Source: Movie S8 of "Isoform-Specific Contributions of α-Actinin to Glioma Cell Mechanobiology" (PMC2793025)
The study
The authors use siRNA to lower either of two non-muscle isoforms of the actin-binding protein α-actinin (α-actinin-1 or α-actinin-4) in cultured U373-MG human glioma cells, and test what each isoform does in cell structure, mechanics and movement.

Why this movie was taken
It is part of a set combining isoform knockdown with drugs against the myosin contractility pathway. These cells were transfected with α-actinin-4 siRNA (partial knockdown) and exposed to 10 µM ML7, an inhibitor of myosin light chain kinase (MLCK), for 1 h before filming began. Companion movies show control siRNA, α-actinin-1 siRNA, or the ROCK inhibitor Y27632. Single-panel phase contrast, 10× magnification, no fluorescent marker; cells migrate randomly on collagen-coated tissue culture plastic. One frame every 15 min for at least 6 h; the 28 frames would span about 6.75 h if every acquired frame is kept. No clock or scale bar is visible in the first and last frames.

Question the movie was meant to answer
How do α-actinin-4-depleted glioma cells move and change shape while MLCK is inhibited?

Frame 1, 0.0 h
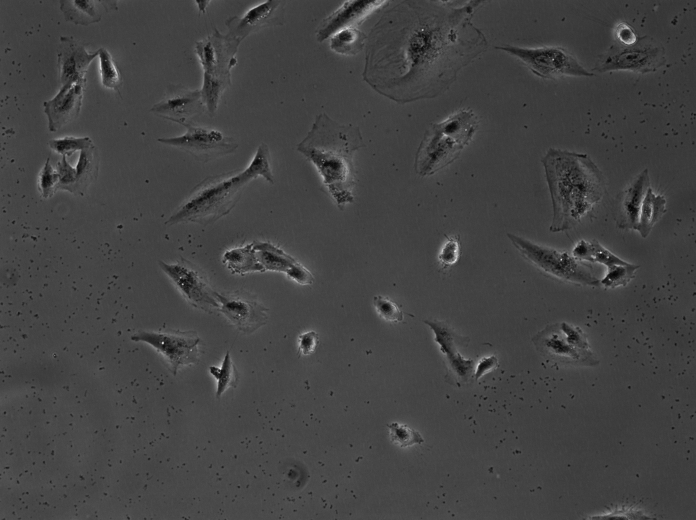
These U373-MG glioma cells crawl singly or in small contact groups on collagen, gripping it through integrin adhesions. In a crawling cell, actin polymerisation pushes out a thin lamella, while myosin II pulls on actin bundles to load the adhesions and retract the rear. α-Actinin-4 crosslinks those filaments and helps couple them to adhesions; MLCK switches on myosin II by phosphorylating its regulatory light chain. Here α-actinin-4 is partly depleted and ML7 has inhibited MLCK for an hour, so the movie asks how cells move when crosslinking and one route to contraction are both weakened. α-Actinin-1 and ROCK, which also promotes myosin activity, probably still provide some of each.

The cells remain attached and many are polarised: the central one spreads a broad, thin, ruffle-poor lamella from one side of its thick, granular cell body, opposite a narrow, probable tail. Others are spindles, and one very large flat cell shows faint curved lines that may be actin bundles, suggesting that some organised cytoskeleton persists. Several small, phase-bright cells are compact with fine spikes, either filopodia or retraction fibres, so they are poorly spread or have recently retracted. Without a control or a pre-drug frame, none of these shapes can be assigned to knockdown or ML7.

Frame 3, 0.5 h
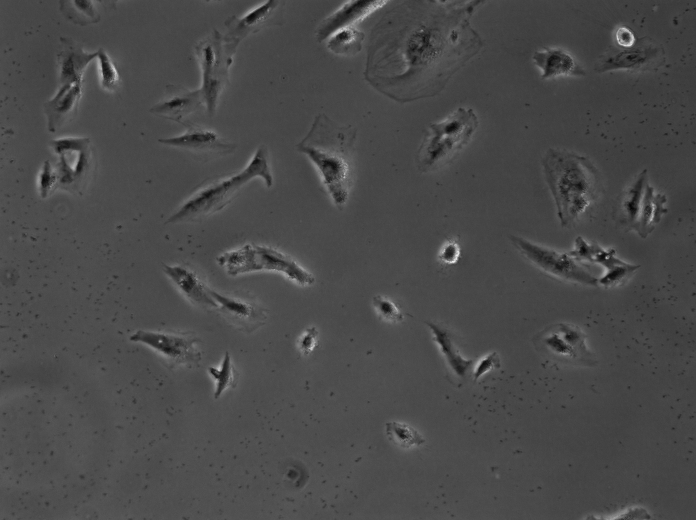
Glioma cells can still release and retract under this treatment, but the whole field is almost motionless for the first quarter-hour and only then stirs. The clearest case is the spindle cell beside the rounded cell at the upper right. It holds its shape at 0.2 h, then by 0.5 h has lost its long process on one side and shortened the other, leaving a compact, ragged-edged body that barely shifts. Withdrawal from both ends suggests tension stored across the cell was released as adhesions gave way, rather than a step forward. That tension probably comes from ROCK-driven or residual MLCK-driven myosin II, or from passive elastic recoil of the stretched cortex; the movie cannot separate these. Losing α-actinin-4 could also weaken the adhesions.

The broad cell below it draws in one lower corner, narrowing its base on a smaller scale. The central cell keeps its lamella, and most others hold their positions. Such a uniformly quiet start, after an hour already in ML7, suggests cells slowed by cooling or handling, though two closely spaced first frames would look the same. A slight focus change makes the apparent loss of fine spikes unreliable.

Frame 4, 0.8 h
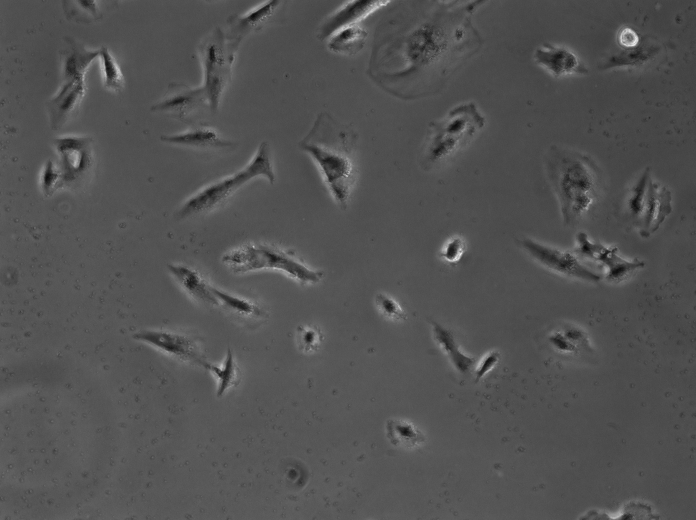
Protrusion is now clearer than release, so the cells can still extend actin-based edges and spread under ML7. At the lower left, a polarised cell extends its near end into a narrow process that reaches the small spiky cell beside it, closing the gap between them; the contact may be only touching or overlap. A compact cell near the middle flattens into a thin skirt around its dark centre, as expected if actin polymerisation and new integrin adhesions outpace cortical tension. The elongated cell to the right of the central cell pushes out a more angular, ruffled upper edge, and another advances into the field at the lower right.

The forked spindle left of the central cell draws in its tapered tail while its fork largely holds, more like ordinary rear retraction than the earlier collapse from both ends. Residual or ROCK-driven contraction could supply that pull. A small common shift of the field and softer focus make smaller movements and spike loss unreliable.

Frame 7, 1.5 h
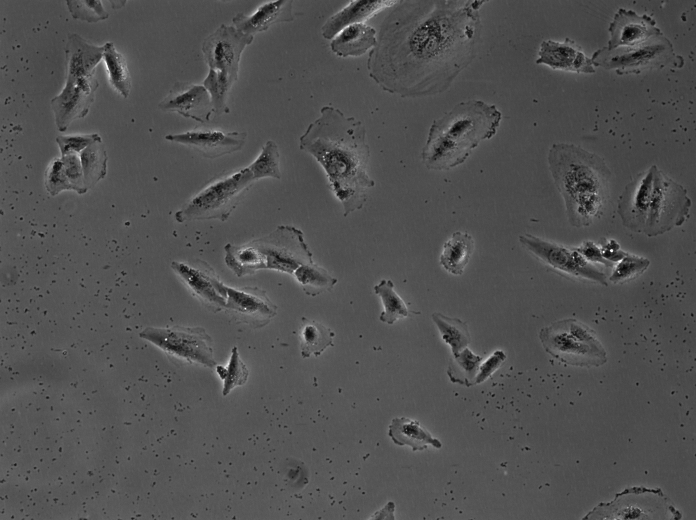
Actin-driven spreading now dominates across the field. The sharper focus explains the crisper edges at 1.0 h, but the cells keep widening afterwards. The rounded cell at the upper right is still spherical at 1.0 h, then flattens against its neighbour within half an hour, so it can still build new adhesions. The compact bright cell right of centre flattens into an oval, and a small one nearby becomes polarised, with a broad ruffled front opposite a thin tail. The curved group below the central cell throws out a fan-shaped lamella, its dark rim probably ruffles.

Branched actin assembly is probably outpacing cortical tension, but the cells have become steadily more active since their almost still start, so recovery from cooling or handling is at least as likely a trigger as MLCK inhibition. The companion α-actinin-4 siRNA movie with Y27632 opens with the same build-up of ruffling, whereas control siRNA cells in ML7 are equally active from the first frame. α-Actinin-4 loss could contribute: in fibroblasts its knockdown speeds spreading (PMC2978680).

A boundary now visible at the base of the "forked spindle" suggests two abutting cells, and its tapered end has broadened, so my rear-retraction reading at 0.8 h was probably wrong.

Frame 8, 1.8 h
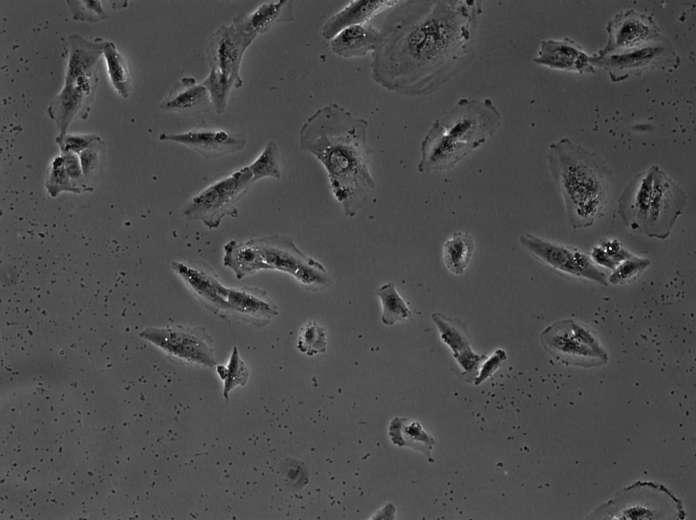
The cells' spreading phase was not a steady state: several lamellae collapse within a quarter-hour while others still push out, so these edges cycle between protrusion and withdrawal. The curved group below the central cell loses the fan it had just made, leaving a smooth, narrow margin, while ruffles thicken at its opposite end. The fan's dark ruffled rim at 1.5 h suggests its front was already lifting rather than adhering. Weak adhesion, perhaps worsened by α-actinin-4 loss, plus retrograde actin flow or residual ROCK-driven contraction, could then pull it in. The small flattened cell below likewise draws in its skirt.

Protrusion persists elsewhere. The central cell's front bulges into a smoother arc, and the upper-left cell extends a narrow process to the cluster beneath it. The pair left of the central cell shortens its tapered end while ruffling out sideways, a local change of direction rather than a step forward. "Spreading dominates" at 1.5 h therefore described a passing phase.

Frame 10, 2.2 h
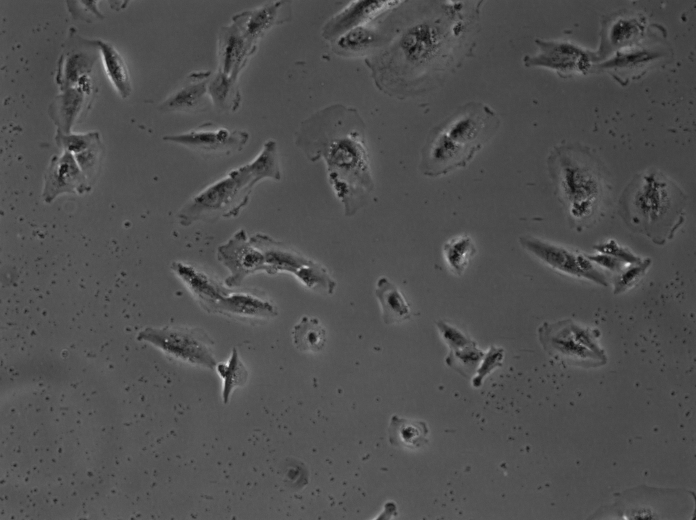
The cells keep making and withdrawing protrusions but rarely hold one direction, so actin remodelling yields turns and shape changes more than net travel. The small cell near the bottom, ruffled at one end and tailed at the other, sprouts a ruffle at the tail by 2.0 h. Fifteen minutes later, it has lost the tail and become nearly round. In the contact pair nearby, the smaller cell's dark knob shifts from one end to the other, while its partner shortens and spreads sideways.

The curved group regrows an angular lamella at its ruffling end, and the small round cell below rebuilds its skirt, so the earlier collapses were reversible. The central cell's broad front persists with little advance.

Weak actomyosin tension may leave rival fronts uncoordinated, because rear contraction normally helps stabilise a single axis. α-Actinin-4 loss could add to this by shortening adhesion lifetime, but untreated glioma cells also repolarise. Softer focus limits reading of fine edges.

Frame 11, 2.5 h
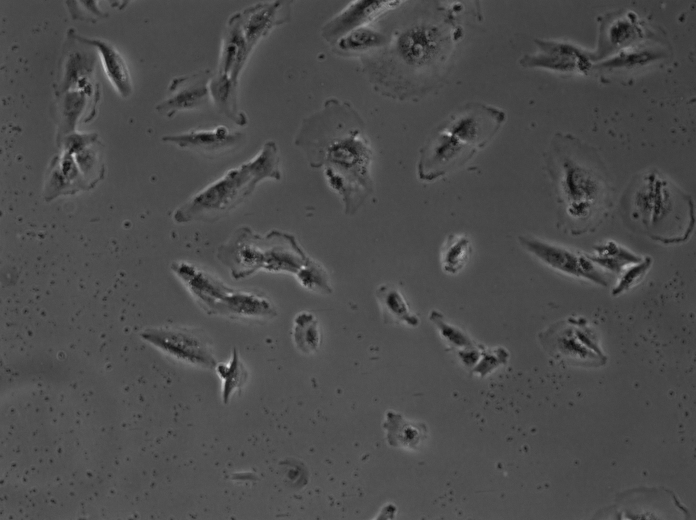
The cells now gather their ruffling into fewer, stronger sectors, so local actin assembly can still break a cell's symmetry under this treatment. The small skirted cell below the curved group had ruffle spots scattered around its rim; it now carries one dense cap at one end while its sides draw in, making it oval. The middle cell of the curved group pushes a dark-rimmed, angular lamella from its convex side, and the far-right cell thickens ruffles along one arc. Locally active Rac and Arp2/3 probably drive this, with membrane tension suppressing protrusion elsewhere.

A chosen front need not last. The small cell right of the group shrinks its knob at one end and extends another from the opposite end. The large cell with two dark centres sharpens into ruffled points at both ends; a bright line between the centres suggests two abutting cells facing apart, though a binucleate cell is possible. Most cell bodies barely move, which supports the earlier picture of weakly coordinated fronts.

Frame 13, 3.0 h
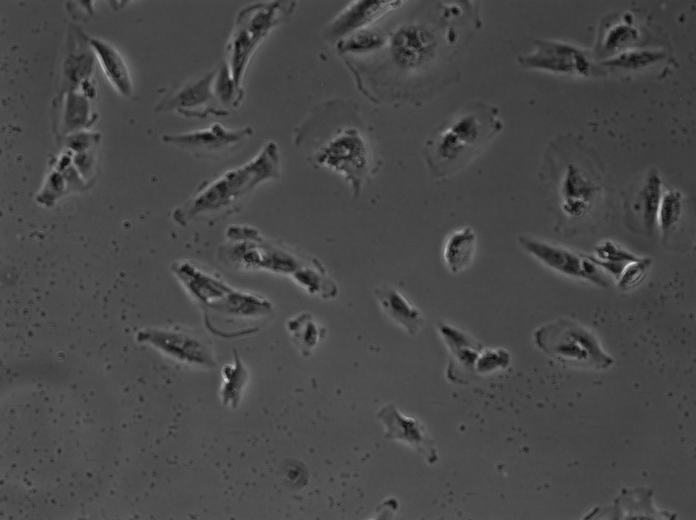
Several cells reorganise their actin into one broad front, often within 15 to 30 minutes, so polarity can still be built under this treatment. The oval cell at the lower right exchanges scattered ruffles for a smooth, dark-rimmed front opposite a tapered tail, and the small cell near the bottom stretches from a ruffled disc into a front-and-tail shape. In two contact pairs, a fan-shaped lamella sprouts sideways on the free side. Contact may locally suppress protrusion and steer actin assembly there, though two examples cannot show this. Cell bodies still move little.

Contacts also loosen. The far-right cell's streaked centre resolves into two bodies separated by a bright cleft, while its thick ruffled arc reaches the edge of the field and then fades. Two elongated bodies with bright lines between them were already there at 0.0–0.5 h, before the lamella spread over them, so these are probably two overlapping cells sliding apart rather than new daughters. The two-centred cell seems to lose its central line and lower ruffled point, but focus is at its softest here, so this says nothing reliable about whether it is one cell or two.

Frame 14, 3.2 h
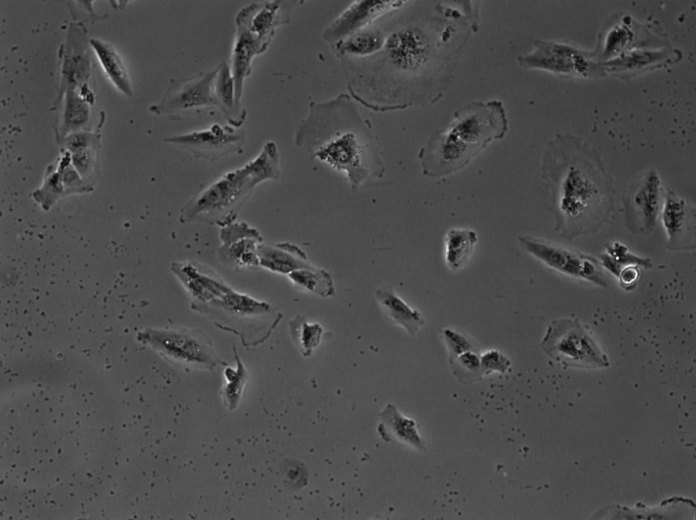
A cell can still round up under this treatment: in the cluster right of centre, the oval cell at the end contracts within 15 minutes into a compact sphere with a bright phase rim, while its neighbours stay spread. It has released most of its adhesions and its cortex has drawn in, probably through residual or ROCK-driven myosin II. Mitotic entry, detachment and early death would all look like this at first.

Elsewhere the fronts keep remodelling. The sideways fan of the pair below the central cell widens, but its smooth rim becomes scalloped, as if protrusion and adhesion now vary along the edge. The two-centred cell shows its central boundary again and builds a broad ruffled front at one end, and the small bottom cell withdraws its tail with little forward travel.

The far-right bodies move further apart, as expected of the two overlapping cells present since the start. Sharper focus makes margins and granules look crisper, so only changes in outline count.

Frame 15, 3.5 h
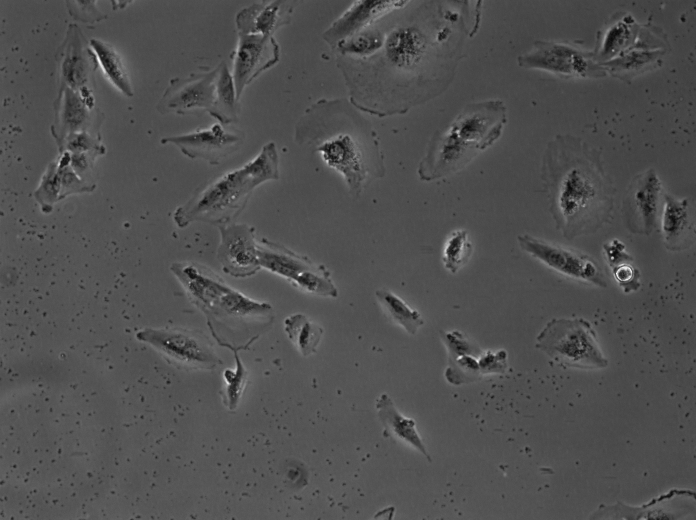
The rounded cell stays spherical, and its cluster loosens as the ragged cell beside it withdraws the process that reached past the sphere and pulls clear of the spindle cell's end. The sphere now sits between dark lobes, so it may lie partly over that neighbour. No cleavage is visible, and mitosis, detachment and death all remain possible.

Elsewhere the cells keep trading one protrusion for another. In the curved group, the ruffling end cell flattens into a broader lamella as the rest straighten into a slender body. The scalloped fan narrows, and its rim now meets the thin process of the small cell below, perhaps by simple overlap. The small oval cell right of centre shrinks to a ragged, brighter body, probably through partial loss of adhesion.

The small bottom cell lengthens at both ends, regaining a long tail, so its earlier withdrawal was temporary. Its body barely moves: actin-driven extension is again outrunning coordinated translocation.

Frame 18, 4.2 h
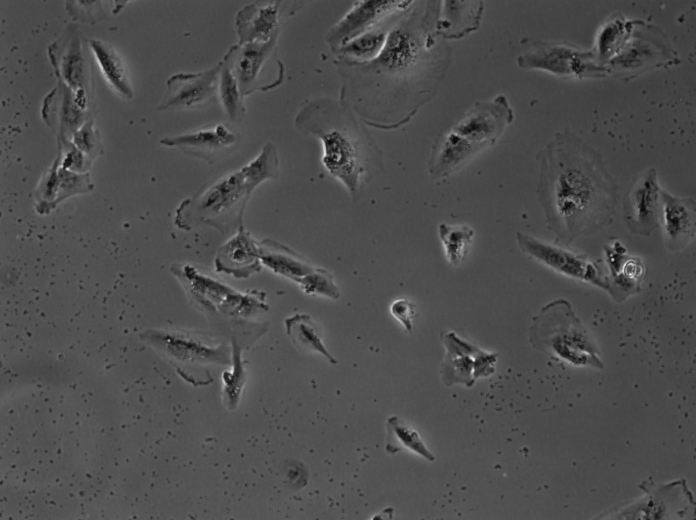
The rounded cell has probably divided. It stays a single sphere at 3.8 h, then by 4.0 h is two touching, phase-bright spheres, about 45 minutes after rounding, a plausible time for mitosis. This makes simple detachment or early death less likely, though fragmentation isn't fully excluded. By 4.2 h the two bodies overlap and neither has clearly respread. If this is cytokinesis, ML7 at this dose and partial α-actinin-4 loss did not block the actomyosin furrow; in other cells RhoA acting through ROCK and citron kinase can drive ring myosin.

A second cell begins to round: the small spindle at mid-field shortens, then by 4.2 h becomes a bright teardrop still held by a tail. Mitotic entry or adhesion loss could explain it.

Other cells build single fronts. The lower-right cell's dark ruffled rim swings round into a broad lamella opposite its tapered tail, and the small skirted cell becomes tailed. The spindle nearby throws out a sideways fan. Actin protrusion still outpaces body movement.

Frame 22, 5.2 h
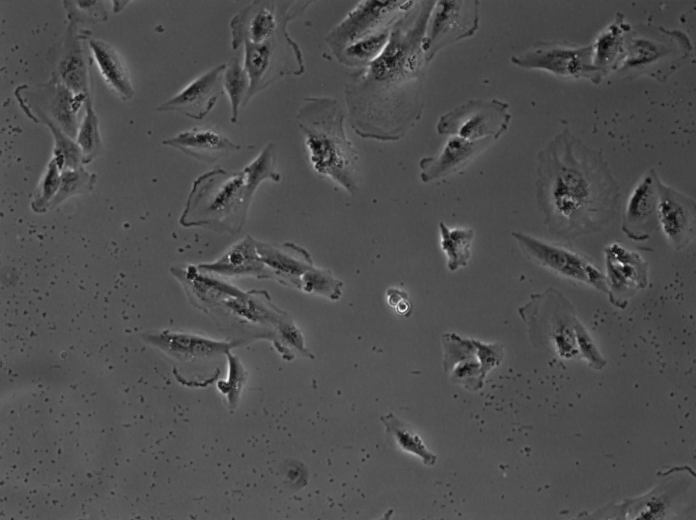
A second cell has now probably divided, strengthening the case that mitosis can proceed under this treatment. The mid-field teardrop releases its tail and is a sphere by 4.5 h, then becomes two touching spheres by 5.0 h. At 5.2 h both remain phase-bright, with a dark fringe beside one that may be early respreading. The first pair has lost its bright spheres and flattened against its neighbour, as expected of daughters rebuilding adhesions and unlike dying fragments. Residual myosin activity, perhaps ROCK-driven, probably powers the furrows.

The two-centred cell pinches at its waist into bodies with opposed ruffled fronts, which supports two abutting cells. The lower-right cell likewise resolves into a granular, spread body and a slender one divided by a bright line, so it too is probably two cells in contact.

Contacts also rearrange. The pair left of the central cell withdraws its link to the curved group and spreads a broad lamella sideways, while the curved group's end cell sends a long process to the tip of the pair below, joining the two groups into a V. At the other end of that pair, the small tailed cell meets the advancing edge and stays beside it, by adhesion or overlap.

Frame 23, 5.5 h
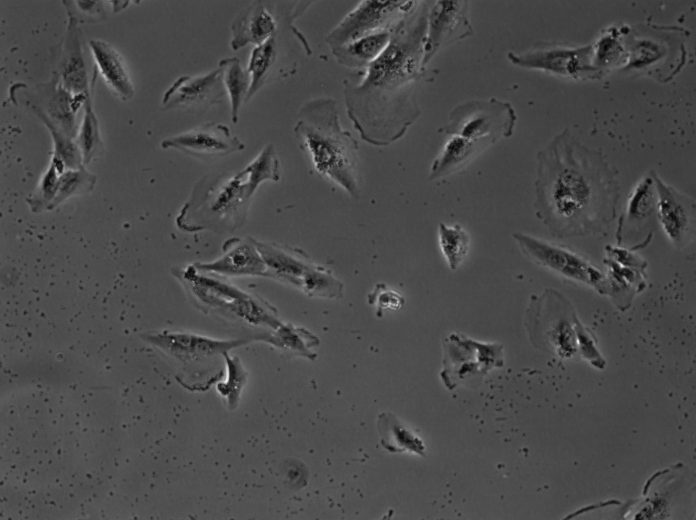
The second division looks more secure, because its probable daughters have begun to rebuild adhesions: a ragged, dark-edged process now reaches out beside the bright bodies, which overlap and are no longer two clean spheres. The fringe at 5.2 h was therefore probably early respreading. Actin assembly and new integrin contacts would explain this, although the process cannot be assigned to one daughter.

Fronts keep being exchanged. The small bottom cell shortens its far end and opens a thin, rimmed fan at the other, a clean front-and-tail shape with little travel. The lower body of the two-centred cell loses its ruffled front and tapers, while its partner keeps one, so their opposed polarity did not last. The broad lamella at the top thickens its dark rim and advances slightly, probably by ruffling at a still-adherent edge.

In the pair left of the central cell, a bright gap widens between the bodies, supporting two abutting cells whose contact is loosening, perhaps under residual tension.

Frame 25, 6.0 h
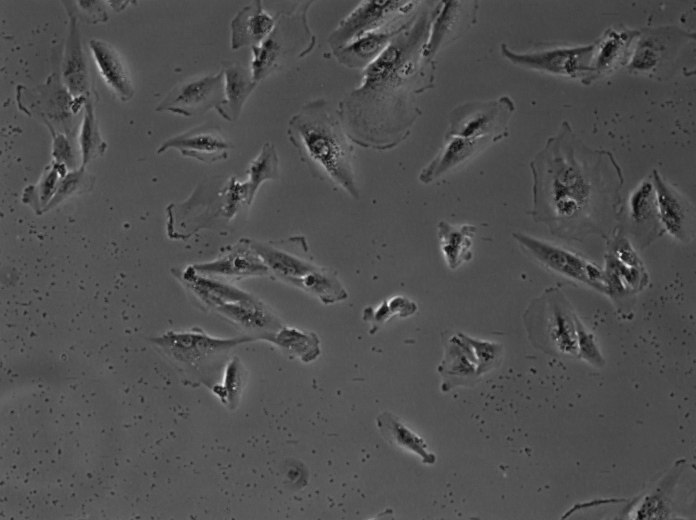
The mid-field daughters now spread away from each other, which further strengthens the division reading. Their overlapping bright bodies become two darker arms set at an angle by 5.8 h, then lie end to end by 6.0 h with ragged tips facing outward. New adhesions and actin assembly at the free ends probably pull them apart, and in other cells such traction helps stretch the midbody; whether a bridge still joins them is unresolved here.

The radially spread cell below the upper-right group builds dark ruffles along both flanks and a pointed top, so even a long-quiet edge can restart protrusion. The two abutting cells lengthen, and the lower one regains a blunt ruffled tip, so its loss of opposed polarity at 5.5 h was temporary.

Other fronts fade: the spindle's sideways fan at the lower left loses its thick rim beside the small spiky cell, and the bottom cell narrows its fan while its opposite end extends into a knob. Local actin remodelling again exceeds body displacement.

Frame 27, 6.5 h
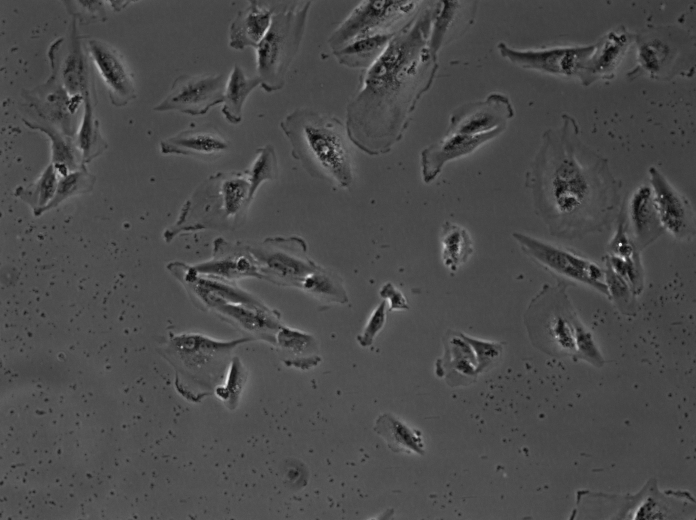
The mid-field daughters complete more of their respreading: by 6.2 h they pull into two separate darker bodies, and by 6.5 h one is a slender spindle while the other is a compact, ragged cell. They still meet at a narrow bright junction, which could be a midbody bridge or simple contact. Adhesion and actin assembly are evidently restored, though unequally.

Front and rear briefly cooperate in the central cell, which shortens its tail by roughly a tenth of its length after 6.2 h as its lamella edges outward on the opposite side. Limited rear release therefore remains possible with MLCK inhibited, perhaps through ROCK-driven myosin or passive recoil.

Most other edges keep cycling. The abutting pair shortens by 6.2 h, then re-extends with a broad ruffled foot. The pair left of the central cell loses much of its sideways lamella, the radially spread cell's flank ruffles fade, and the bottom cell withdraws its knob. One movie cannot credit either treatment with this pattern of vigorous remodelling and little travel.

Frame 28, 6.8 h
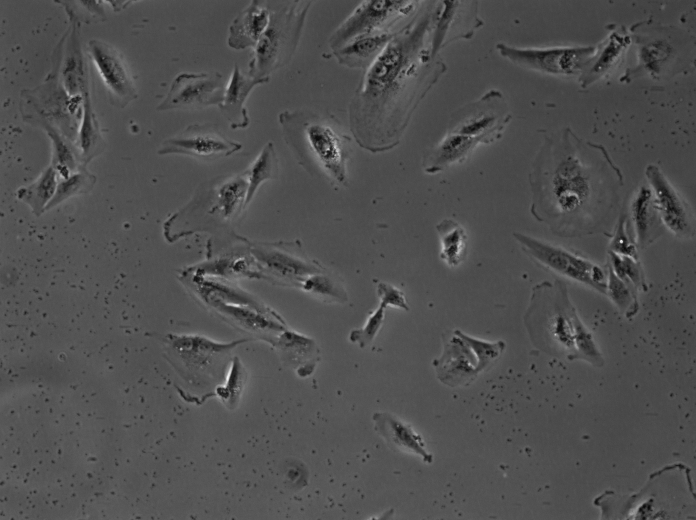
The probable mid-field daughters stay linked while rebuilding separate fronts. The bright junction between them becomes a thin, dark neck, the upper one flattens, and the lower one's outer end swells into a blunt ruffled lobe. Outward traction on new adhesions probably stretches the neck, which could be an intercellular bridge awaiting abscission, though simple contact would look similar. Residual myosin activity appears sufficient for division, but its completion is not shown.

Other cells redistribute their protrusions. A spindle in the upper-left group sends out a long, hooked process, the small oval cell right of centre replaces its lower knob with a fan at the opposite end, and the cell entering at the lower-right corner pushes out a rounded, dark-rimmed lamella. The two abutting cells lose much of their ruffled foot, while the formerly tailed cell at the end of the lower pair gathers its ruffled arc into a knob.

The movie thus ends with actin assembly and adhesion still active but poorly coupled to travel: allowing for the shift of the field, most cell bodies lie within about half a body length of where they began. Replicate tracks against the companion movies are needed to tell whether α-actinin-4 loss, ML7 or normal glioma behaviour explains this.

